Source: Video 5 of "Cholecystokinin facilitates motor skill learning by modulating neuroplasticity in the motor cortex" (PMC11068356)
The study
The authors train mice to reach through a slit with the dominant forelimb for a single food pellet, and test what the neuropeptide CCK does in this learning, comparing C57BL/6 mice, Cck knockout mice and C57BL/6 mice given a CCK-B receptor antagonist (L365.260).

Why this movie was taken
It is an example of the raw calcium imaging. Virus carrying GCaMP6s (brighter when calcium rises, a proxy for neuronal spiking) was infused at the surface of the motor cortex contralateral to the dominant hand, aiming at layer 2/3 neurons. A head-mounted one-photon miniscope images through a glass cranial window in an awake mouse in the training chamber. Single greyscale panel, no labels, clock or scale bar. The original recordings cover about 1.0 × 1.0 mm at 608 × 608 pixels for about 10 min; whether this file is cropped, resized or sped up is not stated, nor are the frame interval, the mouse's group or the training day.

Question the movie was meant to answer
Can calcium signals from individual motor cortex neurons be seen with this preparation, and how do they vary over space and time?

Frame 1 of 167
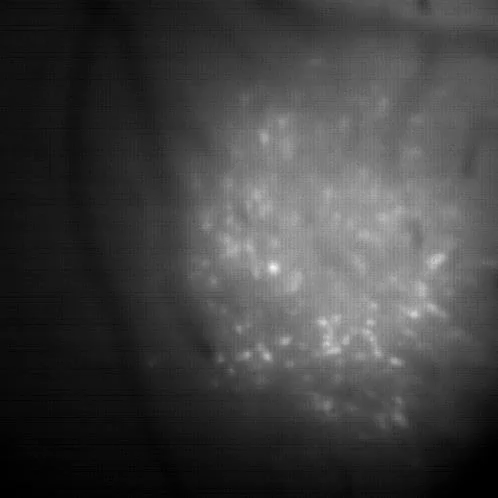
Neurons in the superficial motor cortex of an awake mouse, opposite its reaching hand, are reporting their calcium through virally delivered GCaMP6s. When such a neuron fires, voltage-gated channels admit calcium, GCaMP6s binds it and brightens, and the signal fades over roughly a second or more as calcium is cleared and the slow sensor releases it. Layer 2/3 pyramidal cells integrate sensory, thalamic and other cortical inputs and drive deeper output layers. In other work their activity patterns are reshaped as a skill is learned, and the study asks whether CCK, acting through CCK-B receptors, is needed for this. The movie itself tests whether single cells can be followed.

At this moment dozens of compact spots, probably cell bodies, stand out within one patch of cortex, which likely marks where the virus spread and the focus is good. One cell is far brighter than its neighbours, and several others cluster along one margin of the patch. The haze between them is probably neuropil and out-of-focus cells, which one-photon light cannot exclude, while the dark bands are probably blood vessels absorbing light. A single frame cannot separate firing from strong GCaMP6s expression or high resting calcium; only brightening and fading will.

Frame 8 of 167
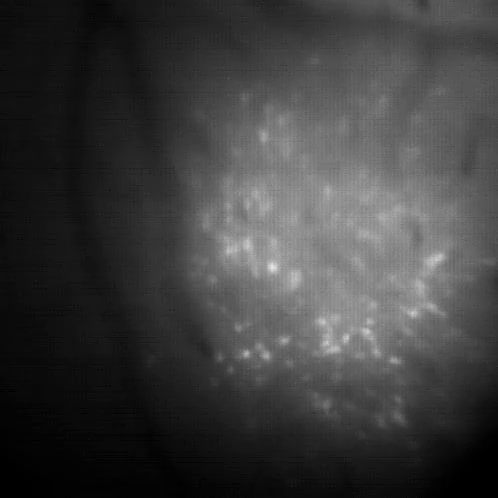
Individual neurons are now changing their calcium independently, the first sign that part of this signal is activity rather than fixed GCaMP6s expression. The brightest cell dims modestly while the broader, blurrier cell beside it brightens by the middle of the interval and stays raised, as do a cell in the cluster on its other side and one or two in the chain along the patch margin. Opposite changes in such close neighbours are hard to explain by a shift in focus or illumination, which should affect them together. More probably the rising cells fired, admitting calcium faster than pumps and exchangers removed it, while the brightest cell fired less. The blurred cell probably lies out of the focal plane.

Most other spots hold nearly steady, so their brightness probably reflects expression or resting calcium. The diffuse haze dims slightly, perhaps from lower neuropil activity, though tissue motion or illumination could also do this. Without a known frame interval, the kinetics cannot be timed.

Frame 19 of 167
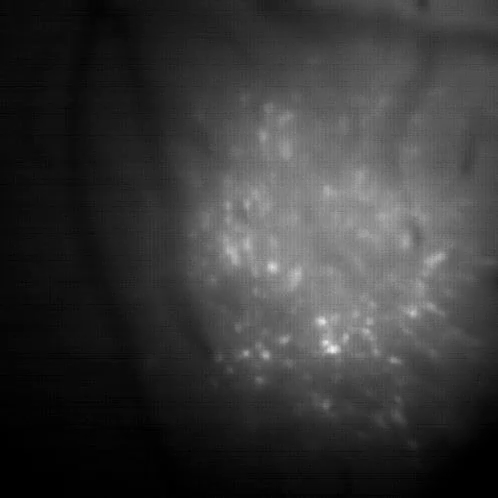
A small group of neighbouring neurons at the patch margin is now building up calcium and has become as bright as, or brighter than, the cell that dominated earlier. Two touching cells at the base of the cluster rise first and keep climbing, and a third just above them follows, becoming clearly bright only late in the interval. This stepwise, sustained rise fits repeated firing, with calcium entering faster than it is cleared so that GCaMP6s signal accumulates. The cells may share an input or excite one another, although scattered light could exaggerate the match between the touching pair.

Nearby cells in the same chain hold or dim slightly, so activity is selective even at this short range. Farther away, a blurred cell beside a vessel emerges late, and a few in the group at the opposite end of the patch brighten. The haze fades further, so these rises are not a general increase in illumination. No behaviour is shown, so they cannot be tied to reaching.

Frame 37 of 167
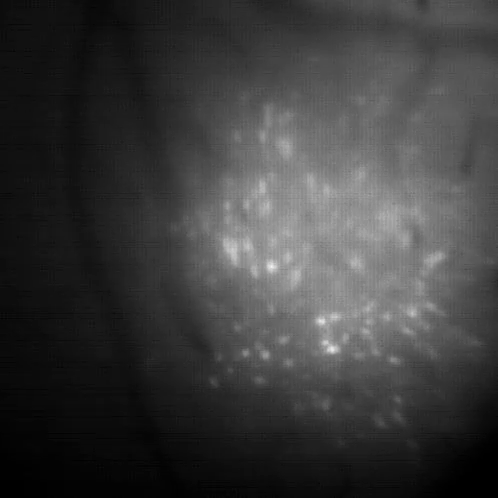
Activity is shifting to a different set of neurons, so the active population turns over while the tissue stays in place. The touching pair that had built up calcium now dims modestly, probably because its firing slowed and clearance caught up with entry. Meanwhile, cells that were barely distinguishable from the haze emerge at scattered sites: several midway through the interval, including one in the middle of the patch that then stays visible, and another beside the upper cell of the pair's cluster only near the end. A group at the opposite margin brightens earlier and holds.

The originally dominant cell dims and then rebrightens by the end, while its blurred neighbour weakens late. A fall and recovery in one cell suggests renewed firing and argues against bleaching as the cause of its dimming. The staggered, dispersed onsets favour separate inputs over one spreading wave, although slow GCaMP6s kinetics hide individual spikes. Small focus shifts could still contribute to the blurrier cells.

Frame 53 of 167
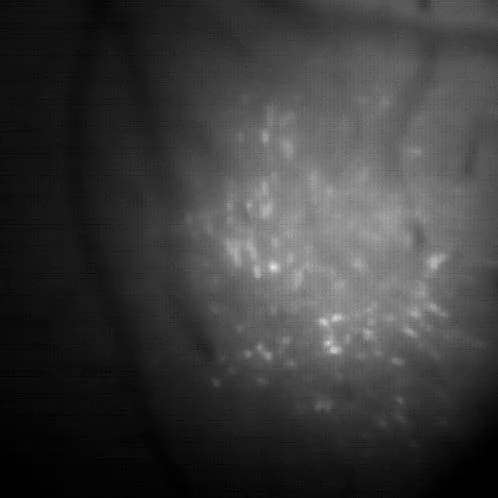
Recruitment of neurons is finishing, and what follows is mostly decay. Several cells gain GCaMP6s signal in the first half of the interval: the cell beside the short vessel nearly doubles, cells next to the originally dominant one rise, a blurred cell near the larger vessels emerges and persists, and the elongated cell at the side of the patch brightens. Almost none begins later, and many cells fade gradually, as calcium clearance and slow sensor release would produce once firing slows.

Adjacent cells again diverge. In the margin cluster the lower cell of the touching pair and the upper-left cell lose signal, while the upper cell of the pair regains some and the cell beside the upper-left one keeps rising until about a third of the way through, then holds. The cluster's earlier joint rise therefore did not mean its cells always act together. The mid-patch cell that appeared earlier fades, as does the blurred cell beside the originally dominant one, which itself stays bright. Sideways shifts of the tissue are small, so focus is an unlikely cause of these opposite changes, though it could alter the blurrier cells.

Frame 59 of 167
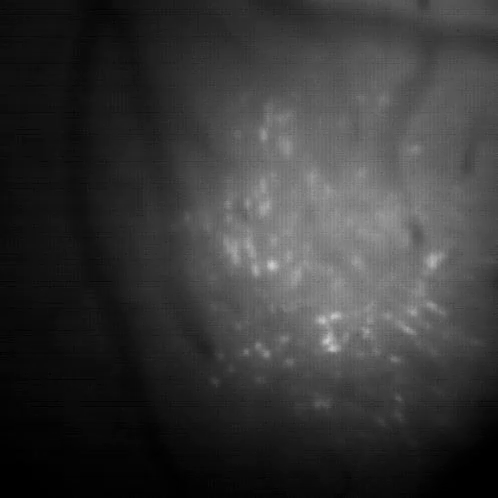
Most neurons now hold or slowly lose calcium signal, and the clearest candidates for new firing are local. In the margin cluster, the signal just above the touching pair brightens midway and stays raised, so that the cells nearly merge. A cell was visible in that gap at the start of the movie and then faded, so it is probably that cell firing again, possibly together with its lower neighbour. The cluster's two upper cells weaken slightly, which fits separate control of cells within the group.

The elongated cell at the side of the patch also lengthens as signal rises at its inner end, probably because an adjacent cell has been recruited. The originally dominant cell dims modestly, as do several cells along the chain. The tissue shifts slightly just as the cluster signal brightens, and the haze dims a little both inside and outside the patch, so motion or illumination may account for some small losses. The two local gains persist after the shift, which makes calcium entry the more likely cause.

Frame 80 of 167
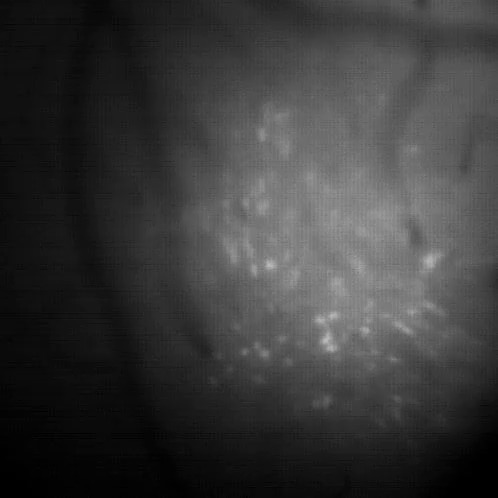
The population is mainly relaxing, with only a few weak recruitments. The originally dominant cell, the groups above it and most of the margin cluster dim gradually. Many cells lose signal smoothly together and none drops abruptly, which fits slowed firing, calcium clearance and slow release of calcium by GCaMP6s better than an abrupt change of focus, although a slow focal drift could add to it.

Against this trend a blurred neuron just inside the patch, above the margin cluster, gains a little signal, most visibly near the end. In the middle of the patch the cell that had faded earlier keeps weakening, while the spot touching it on its outer side slowly brightens, so this is probably a neighbour being recruited rather than the same cell recovering. The inner end of the elongated cell at the side of the patch also brightens early and holds, and one cell in the chain beside the cluster gains briefly. These rises are local and persist, so they are better evidence of calcium entry than a shared change in focus or light would allow.

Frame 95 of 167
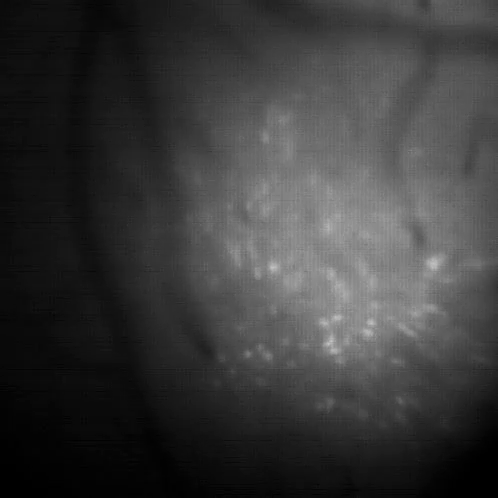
Neurons in and above the patch margin are being recruited one after another. Just beside the margin cluster, a cell that was faint next to a brighter neighbour gains GCaMP6s signal first, about a third of the way through, and stays raised, so the two now stand out as a pair. Next, a cell appears beside the blurred neuron that had begun rising earlier, and the two together look like one elongated streak. Last, a compact cell deeper inside the patch brightens, clearly only at the end. Separate onsets that persist suggest separate bouts of firing, though overlapping blur makes the streak hard to assign to cells.

The touching pair in the margin cluster dims, consistent with slower firing and calcium clearance, while the bright cell beside the short vessel stays high. The haze within the patch rises slightly, perhaps from neuropil activity. The tissue also shifts sideways, and some sharp groups soften, so focus probably contributes to the losses. It explains the staggered local gains less well.

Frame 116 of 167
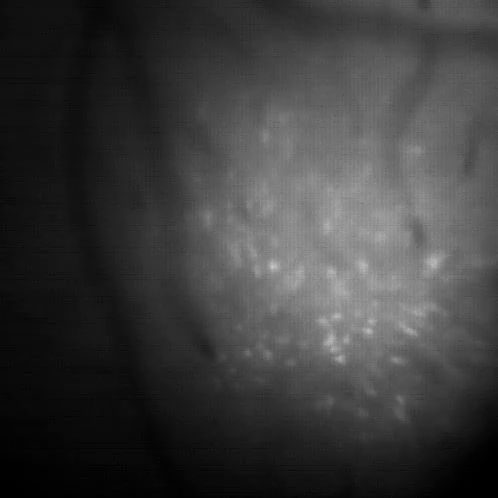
A neuron inside the patch, between the two-cell streak and the bright cell beside the short vessel, has probably begun a bout of firing. It starts as a faint smear, brightens rapidly to its peak before midway, then loses some GCaMP6s signal but stays visible. A rapid rise with a slower, incomplete decline fits a burst of calcium entry followed by clearance, perhaps with some continued spiking. A second, blurrier cell deeper in, toward the vessel, emerges at almost the same time and keeps a modest gain, and a cell near the large vessels brightens late.

In the margin cluster, the touching pair loses signal while a cell just below it gains in two separate steps, the second about midway, as two successive bouts of firing would produce. The compact cell deeper in the patch, which had just been recruited, rises a little further and then fades only slightly, and the streak weakens slowly, so their decay has barely begun. The haze ends close to where it started, so brighter illumination does not explain these locally timed rises. Some sharp cells at the opposite end of the patch continue to fade gradually.

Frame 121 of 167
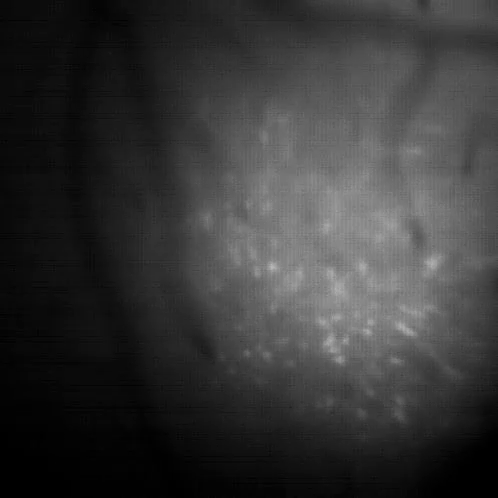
A few neurons begin new bouts while most hold. The strongest is in the elongated pair beside the margin cluster: both ends brighten from about the start of the interval, most at the inner end, so the cell looks longer because its own or an adjoining cell's calcium is rising. Just above it a drawn-out spot also emerges. In the two-cell streak inside the patch, the lower cell gains signal late, and a blurred cell on the inner side of the short vessel rises out of the haze within a few steps. Each gain is local and keeps its place, as calcium entry in separate cells would produce.

The neuron that recently peaked between the streak and the bright cell by the vessel stays visible, consistent with slow GCaMP6s decay or continued spiking. In the margin cluster several cells weaken slightly. The haze dims by a few percent inside the patch and beyond it alike, so slightly lower illumination or tissue motion probably explains the small shared losses, but neither would brighten these cells.

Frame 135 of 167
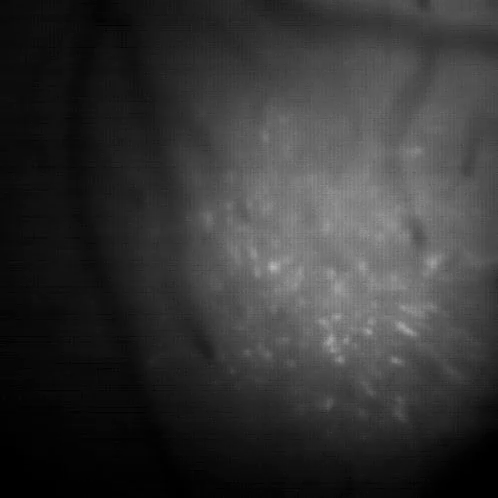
Activity inside the patch is subsiding, while the originally dominant cell keeps its high calcium and regains prominence as its surroundings dim. The neuron that recently peaked fades slowly without disappearing, and the compact cell deeper in the patch sinks toward the haze, so its bout looks finished. The lower cell of the streak brightens a little more at first and then declines. The blurred cell on the inner side of the short vessel holds its new signal and then slips back slowly, so its quick rise and slow fall look like one small burst of calcium entry.

Not all cells are quiet. Early in the interval a cell at the patch margin beyond the cluster and another farther out brighten and stay raised, and the elongated cell beside the cluster remains bright. After that almost no new rise begins. The haze dims more inside the patch than outside it, which fits lower neuropil activity, although a change in focus or illumination could contribute. A uniform drop in light would not spare the dominant and elongated cells.

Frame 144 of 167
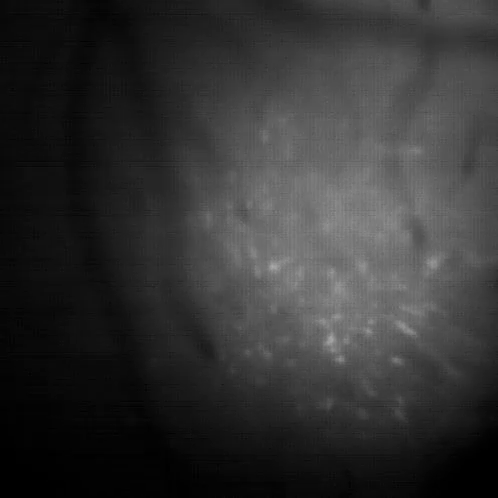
The earlier bouts inside the patch keep winding down, and no neuron begins a strong new one. The cell that peaked between the streak and the vessel-side cell fades gradually towards the haze, and the blurred cell beside the originally dominant one weakens as well. This fits slowed firing, with calcium clearance and the slow release of calcium by GCaMP6s drawing out the decline. The dominant cell itself now dims, while a small feature touching it becomes clearer early and stays visible. That could be a neighbouring cell with modest new calcium entry, or one simply less masked by the dominant cell's glare.

The cell beside the short vessel and the margin cluster remain prominent, so the loss is uneven. The haze dims too, however, and a small vessel near the opposite margin becomes more distinct, so a change in focus or illumination probably contributes. The dominant cell's renewed prominence in the previous interval was therefore short-lived.

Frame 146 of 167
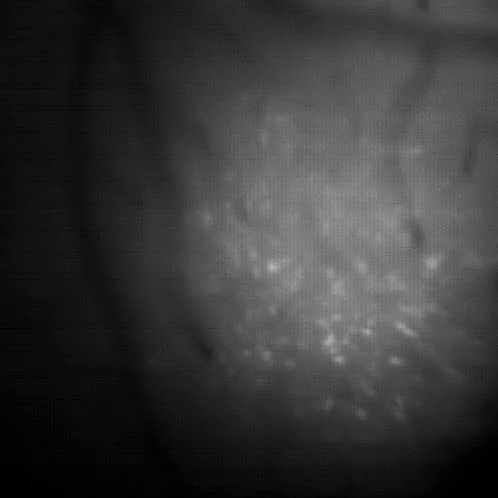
Several neurons may be starting bouts after the quiet stretch. A blurred neuron inside the patch, on the near side of the bright cell beside the short vessel, is barely separable from the haze until the last step and then emerges as a soft patch, as calcium entry in an out-of-focus cell would produce. It lies well apart from the cell that recently peaked nearer the streak, so it is a different neuron. The clearest gain is in a small cell of the chain along the margin, and a few others there and below the touching pair also rise, while no cell clearly falls.

The haze brightens by about four to six percent within the patch, reversing its recent dimming, but hardly changes over the cortex beyond it. That contrast favours synchronous neuropil activity or many weakly active out-of-focus cells over brighter illumination, although a slight tissue shift could contribute. The originally dominant cell rises only slightly and the touching pair changes little. Over so short an interval the gains must persist to count as bouts.

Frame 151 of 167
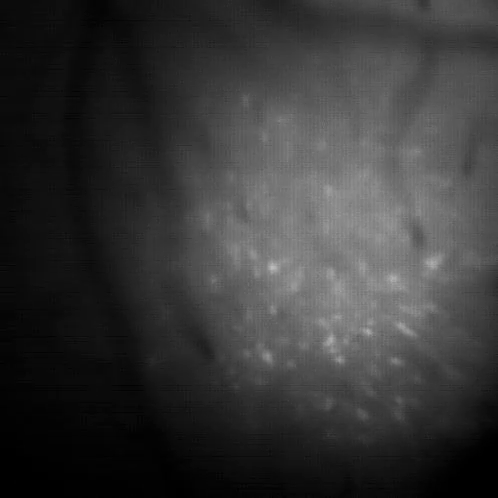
A population of neurons is being recruited together, with gains at scattered sites and no clear losses. The strongest is in the chain along the margin, on the dominant cell's side, where a cell that had been fading since the start roughly doubles its GCaMP6s signal. The blurred neuron flagged just before, near the bright cell beside the short vessel, condenses stepwise from a soft patch into a distinct spot, as repeated calcium entry outpacing clearance would produce. The vessel-side cell gains a little around midway and stays raised.

Deep in the patch a compact cell emerges around midway and holds. It is not the deep cell that fired earlier, but a neighbour farther in, at a site that was bright early in the movie, so it has probably been recruited again. Another appears at the patch's far end at about the same time, one at the edge nearest the large vessel follows, and one deep in the patch becomes clear only late. Near-simultaneous onsets at distant sites could reflect shared input. A focus change could sharpen some together, but it should also blur others, which is not seen. The originally dominant cell rises modestly and the touching pair weakens slightly.

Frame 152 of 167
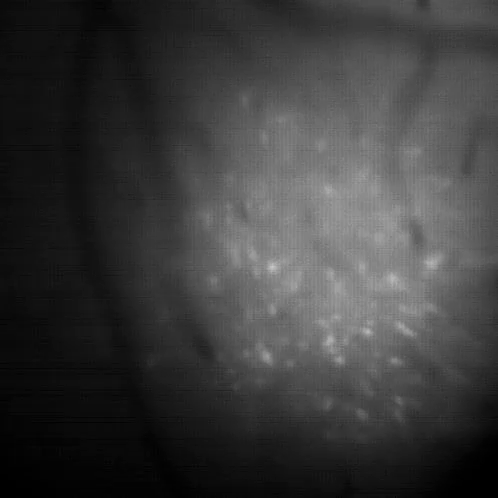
Most neurons keep the calcium levels they had just reached, so the active set persists over this single step. The cell between the streak and the bright cell beside the short vessel remains a distinct spot, which modestly supports the bout inferred earlier. The compact cell deep in the patch also holds. The vessel-side cell looks slightly broader and brighter, perhaps from further calcium entry, but the gain is too small to separate from the rising background.

The clearest change is in the haze, which brightens across the patch and into the dimmer tissue around it, while the originally dominant cell and the touching pair barely change. Synchronous neuropil activity could contribute, since axons and dendrites from many cells sum in one-photon light. A rise this wide and abrupt, however, could equally be a change in illumination or focus, so it is not good evidence that more neurons are firing.

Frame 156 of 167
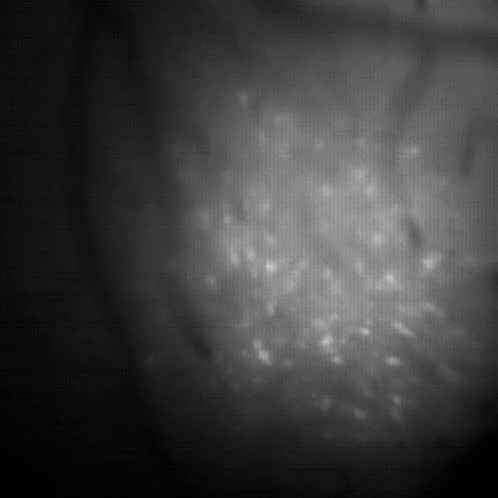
Recruitment accelerates: about twenty sites gain GCaMP6s signal and none clearly loses it, so calcium is rising in much of the population rather than passing from one set of cells to another. A cell on the inner side of the short vessel brightens stepwise into a distinct spot that holds. It lies where a blurrier cell showed a modest bout much earlier, so this is probably renewed firing of that cell. Deeper in the patch, beside the compact cell that recently emerged, a soft upper cell gains signal and its lower neighbour follows, so two adjacent cells stand out by the end. A small cell on the inward side of the originally dominant one rises from nothing to a clear spot.

Cells in the chain along the margin, including one adjoining the cell that rose just before, are recruited too, and the upper cell of the touching pair brightens while its lower partner does not. The haze keeps rising, by roughly five to nine percent in the patch against about two percent beyond it, which supports a broad neuropil or out-of-focus contribution. Onsets only a few steps apart favour shared input, with separate timing in each cell.

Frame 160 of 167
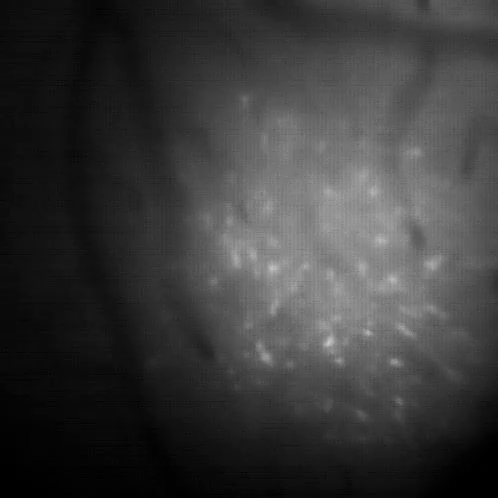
The recruitment wave is ending, and most cells now hold while a few continue to climb. In the margin cluster the upper cell of the touching pair keeps gaining GCaMP6s signal and then holds, while its lower partner stays dim, so two cells that rose together early in the movie are now clearly independent. The small cell on the inward side of the originally dominant one gains a little more and levels off, which fits the end of a burst of calcium entry. The cell that had peaked earlier between the streak and the vessel begins to brighten again, though the gain is still small.

Deep in the patch, the soft upper cell of the recently recruited pair slips back slightly while its lower neighbour rises further, so the two were not driven identically. The cell on the inner side of the short vessel persists, supporting the bout inferred earlier.

The dominant cell and the haze dim slightly, most clearly at the end, and the cortex outside the patch dims a little as well. Lower illumination or a focus change may therefore explain part of this shared loss, so it is weak evidence of reduced firing.

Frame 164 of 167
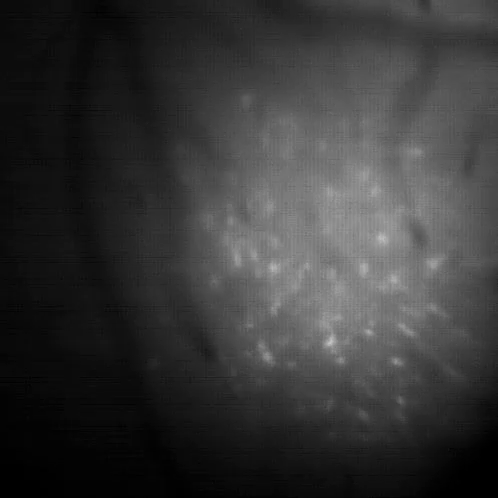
The neuron on the inner side of the short vessel strengthens its bout with a second rise. Its GCaMP6s signal climbs over the first steps and then holds, making it one of the brightest cells inside the patch. A second step on top of a plateau suggests renewed calcium entry before the first load was cleared. The cell between the streak and the vessel that had peaked much earlier also brightens, nearing its former peak, so it has probably begun a second bout after a long decay. Both rises run against slight dimming elsewhere, so brighter illumination is an unlikely cause.

Deep in the patch, both members of the recently recruited pair soften a little, as does the compact cell beside them, which fits the start of slow decay rather than an abrupt end. The more recently recruited cell nearer the vessel remains distinct but begins to fade in the same way.

The haze dims both inside the patch and beyond it as the tissue shifts sideways again. Motion, focus or illumination may explain part of those losses, so they do not show a population-wide drop in firing.

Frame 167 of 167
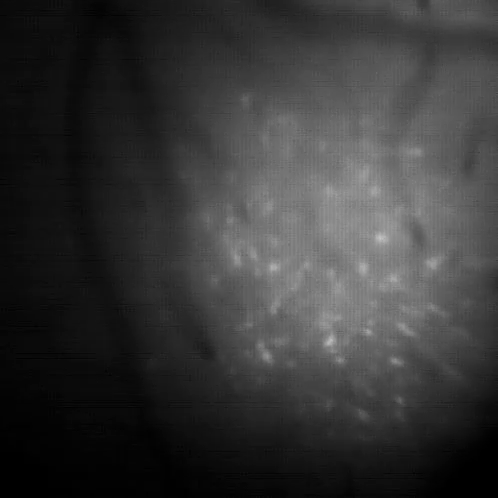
Most neurons keep their recent calcium levels, so the movie ends with the active set largely persisting. The cell on the inner side of the short vessel stays bright and still gains slightly while the tissue moves sideways and back, so calcium entry probably still exceeds clearance there. The mid-patch cell that had begun to brighten again also holds, close to its earlier peak. The originally dominant cell remains visible, at about half its starting contrast. Other cells fade slightly.

Across the movie, local signals rise over about five to twelve frames and then take roughly forty to sixty frames to fall by half. This sharp rise and slow fall is the form expected of calcium transients reported by GCaMP6s, and changes in focus, motion or light would not favour rises over falls in this way. Calcium signals from many probable single neurons can therefore be followed, with neighbours often changing independently. Blurred or touching cells remain hard to separate, and without behaviour or group identity, these patterns cannot be linked to reaching, learning or CCK.

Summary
Layer 2/3 motor cortex neurons are the intended source of this signal. Spiking admits calcium, GCaMP6s brightens, and clearance and slow sensor release draw out the decay. No clock or frame interval is given, so times are frame numbers.

Dozens of probable cell bodies stand out at frame 1, one especially bright. Recruitment then comes in three epochs separated by quieter stretches. In frames 5–46 many cells brighten at scattered sites, including a touching pair in the margin cluster by frame 19. From 47 to 79 few new rises begin and most cells fade slowly. In frames 80–124 cells inside the patch appear one after another, including one that peaks near 102 and declines incompletely. Almost nothing new begins from 125 to 143. In frames 144–158 about thirty sites brighten while none clearly fades, and the haze rises with them, more over the patch than beyond it. One cell on the inner side of the short vessel strengthens again near 162 and stays bright to 167.

The local signals rise over about 5–12 frames and take roughly 40–60 frames to fall by half. Motion, focus and illumination probably contribute to small shared dimming, but they do not explain why abrupt rises far outnumber abrupt falls.

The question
The movie answers it partly. It clearly shows that compact, cell-sized signals can be resolved and followed: the initially brightest cell is recognizable at frames 1, 59, 121, 152 and 167. Variation in space and time is also visible. Margin-cluster cells diverge between frames 37 and 53, an interior cell rises and falls between 95 and 144 and rises again after 160, and the cell on the inner side of the short vessel brightens between 152 and 167. The quick rise and slow decay support calcium transients as the source.

It does not show that every spot is one neuron, because blurred and touching cells overlap and one-photon haze is strong. Without a frame interval, decay times in seconds and firing rates remain unknown. If GCaMP6s decays here over a second or two, the file probably spans seconds rather than the ten-minute recording, but this is a guess. Nothing here tests reaching, learning or CCK.

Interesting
1. Recruitment is clustered in time, at frames 5–46, 80–124 and 144–158, with quiet gaps. In the last epoch distant cells and the haze rise together. Shared input, for example with a movement, could cause this, but one short excerpt cannot show it. High confidence in the clustering, low in the cause. Test by aligning extracted onsets to video of the forelimb and by comparing with shuffled onset times, using a calcium-independent red marker to exclude motion.

2. Margin-cluster neighbours rise together by frame 19 but diverge by 53, and after 152 only the upper cell of the touching pair rises again. They might share some input yet join different ensembles. Moderate to high confidence in the divergence, low in the cause. Test by extracting background-corrected traces and correlating them with distance and reach events, then stimulating single cells optogenetically while imaging their neighbours.

3. The initially brightest cell stays visible throughout, yet its contrast falls by about a third, rises by about half near frames 34–40 and ends near half its starting value. It therefore probably carries activity on top of a high baseline, which could reflect persistent firing, strong GCaMP6s expression or poor calcium buffering. Low confidence in any one cause. Test with a co-expressed reference fluorophore, targeted electrophysiology and imaging on later days, looking for signal filling the nucleus, which in other work marks overexpression.

